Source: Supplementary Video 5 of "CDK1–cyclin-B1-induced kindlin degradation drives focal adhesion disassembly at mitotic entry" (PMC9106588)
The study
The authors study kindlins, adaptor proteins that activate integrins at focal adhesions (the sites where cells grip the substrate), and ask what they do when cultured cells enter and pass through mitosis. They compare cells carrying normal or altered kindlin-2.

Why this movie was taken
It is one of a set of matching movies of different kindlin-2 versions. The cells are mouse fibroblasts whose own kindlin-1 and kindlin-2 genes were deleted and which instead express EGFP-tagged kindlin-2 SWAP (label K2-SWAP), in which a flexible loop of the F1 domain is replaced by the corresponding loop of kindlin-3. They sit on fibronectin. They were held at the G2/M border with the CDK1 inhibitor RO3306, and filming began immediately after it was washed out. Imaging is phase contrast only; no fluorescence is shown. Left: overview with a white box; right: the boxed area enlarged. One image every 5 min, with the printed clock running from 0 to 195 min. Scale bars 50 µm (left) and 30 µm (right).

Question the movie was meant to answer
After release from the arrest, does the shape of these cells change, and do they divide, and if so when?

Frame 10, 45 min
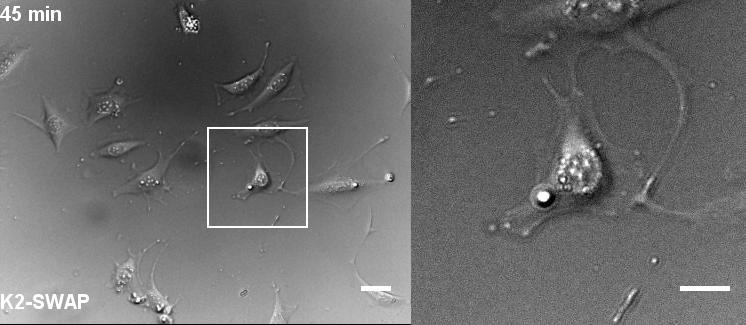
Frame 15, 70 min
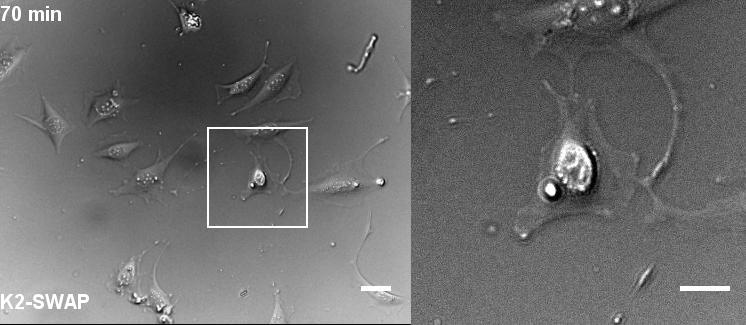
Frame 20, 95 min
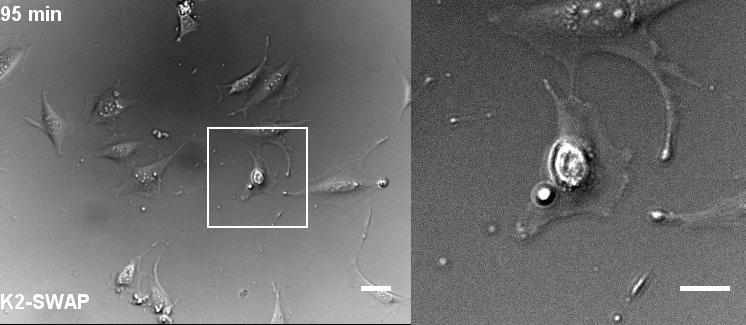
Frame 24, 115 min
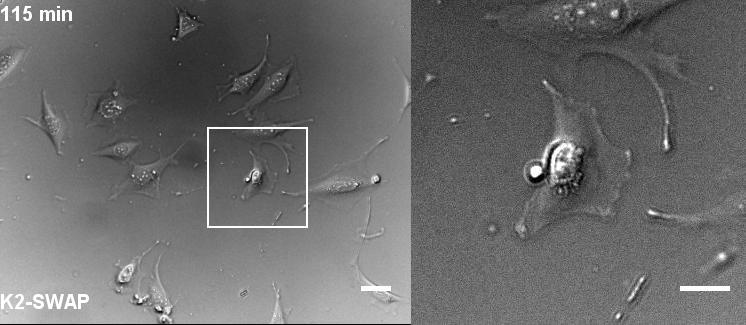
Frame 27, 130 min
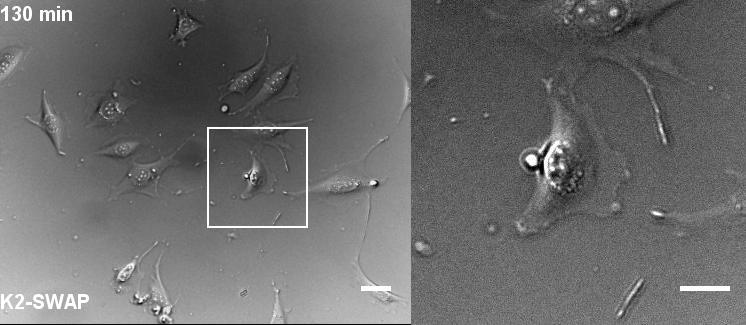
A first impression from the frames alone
Reversible doming on a lamella that never lets go: an aborted mitotic rounding. Seen: from about 60 min the body thickens, becoming a compact refractile oval by 100-105 min close in size to a rounded wild-type cell. It flattens again by 140 min. Throughout, the lamella keeps its anchored corners and concave margins, and no cleavage occurs. Known: CDK1-driven kindlin loss dismantles adhesions at mitotic entry in other work. Inference: cortical contraction and adhesion release are uncoupled, so the body follows a mitotic programme while the periphery does not. Alternatives are an abandoned prophase or an interphase contraction.

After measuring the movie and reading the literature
Cell humps up, stays stuck, flattens undivided
A fibroblast with a mutant adhesion protein swells into a compact dome over a sheet that stays stuck down, then partly flattens without dividing, which is essentially the failed mitotic rounding its own paper reports and pictures.

No marker for envelope, chromosomes, CDK1 activity, DNA content or adhesions is present in this movie, so the proposed mechanism cannot be tested here; what follows is shape.

The first reader saw a fibroblast with non-degradable kindlin heap up and flatten while its surrounding sheet stayed down. The pixels agree. With the bead masked, strongly refractile body pixels go from 0-12 at 20-45 min to 220-320 at 70-110 and fall to 72 at 140 min. At 105-110 min the dome is a smooth oval, about three quarters of the area of a rounded wild-type cell. Lower-left corner and top tip stay within about 2 pixels from 75 to 135 min, against debris that does not move. Three corrections: a left branch retracted before the dome formed, the lower-right corner extended after about 125 min, and flattening is partial, with one edge thick and brightening again at 185 min. No furrow appears by 195 min.

The nucleus offers the best clue. It carries 2-4 round spots until 50 min, mostly ridge-like texture at 55-115 min and 3-4 round spots again by 135-145 min. A flat neighbour keeps 1-3 round spots throughout, while a rounded wild-type cell and a domed 5SA cell show ridges. I infer a mitosis entered flat and left undivided. Against this, the change starts before the full dome, some round spots persist, and the bars at 110 min do not separate; an abandoned prophase is not excluded.

About 2 of 13 SWAP cells in the field dome and flatten. Both K2-5SA movies show a dome on a lamella: one cell spreads again, the other dies. The wild-type cell retracts its margin and cleaves at 30 min, and the S181D insert shows no held lamella.

The source paper already makes this its conclusion: SWAP and 5SA cells fail to round and enter M phase flat. Fig. 4f and Extended Data Fig. 4j,m outline retained margins around refractile SWAP bodies. Fig. 5 and Extended Data Fig. 5 add condensed chromosomes, Mad2 and multinucleation. Its paxillin counts do fall within 10 min, so adhesion is delayed in release rather than permanent. Separate arms for contraction and adhesion loss are established; Ect2 loss is the converse case.

What is left is modest: one cell followed from dome to undivided exit, with ploidy unknown. H2B and a nuclear-import reporter would decide it.

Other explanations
1. Abandoned prophase, about 15%. For: slow entry, rods within a visible outline at 55-75 min, one nucleus with similar spot count before and after. Against: transverse bars at 100-110 min and about an hour of ridge-like texture resembling rounded mitotic WT. Not excluded: needs an envelope marker.
2. Interphase contraction, about 5%. For: phase contrast only; only 2 of about 13 cells dome; no unsynchronised control. Against: flat neighbour keeps 1-3 round spots throughout while this nucleus loses and regains them.
3. Anaphase with failed cytokinesis rather than slippage, a sub-case of the best reading; cannot be told apart. For: parallel bars at 110 min. Against: spacing does not grow.
4. Focus, drift or bead artefact, about 2%. Against: debris fixed to 0 px, lamella sharp, background stable, bead masked.

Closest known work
Nearest, opened: PMC9106588 (source). Same cells, assay and phenotype, pictured in Fig. 4f and Extended Data Fig. 4j,m. Left as new: only the single-cell sequence dome, spot loss and return, exit undivided.
PMC3763371 (Ect2, opened, passages): slow rounding and flat metaphase while focal adhesions disassemble on time; the converse uncoupling. It cites Dao 2009 (Rap1), which I did not open.
PMC7423972 (review, opened, passages): rounding needs CDK1-driven adhesion loss plus cortical tension; flattened cells arrest with spindle capture defects.
Abstracts only: PMC10104879, PMC6122981 (integrin adhesion and CDK1), PMC4949487 (mitotic focal adhesions shape the furrow), PMC13672370 (slippage and genome duplication).

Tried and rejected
Texture segmentation failed: bead contamination and no usable contrast in Video 4. Phase-correlation drift was driven by moving objects and replaced by debris tracking. Radial fits on WT and Video 4 and several SWAP frames were wrong and discarded; the WT threshold area (542-866 px) missed part of the disc, though taken literally it would make the dome equal to or larger than WT. The area threshold of a check tracks only the bright cap. Neighbour spot control in a check was misplaced (a check replaces it). Corner matches before 75 min are weak (0.3-0.6 for the two lower corners). Fig. 4f as the same cell with a 70 min offset: rejected. Full anaphase: not accepted.

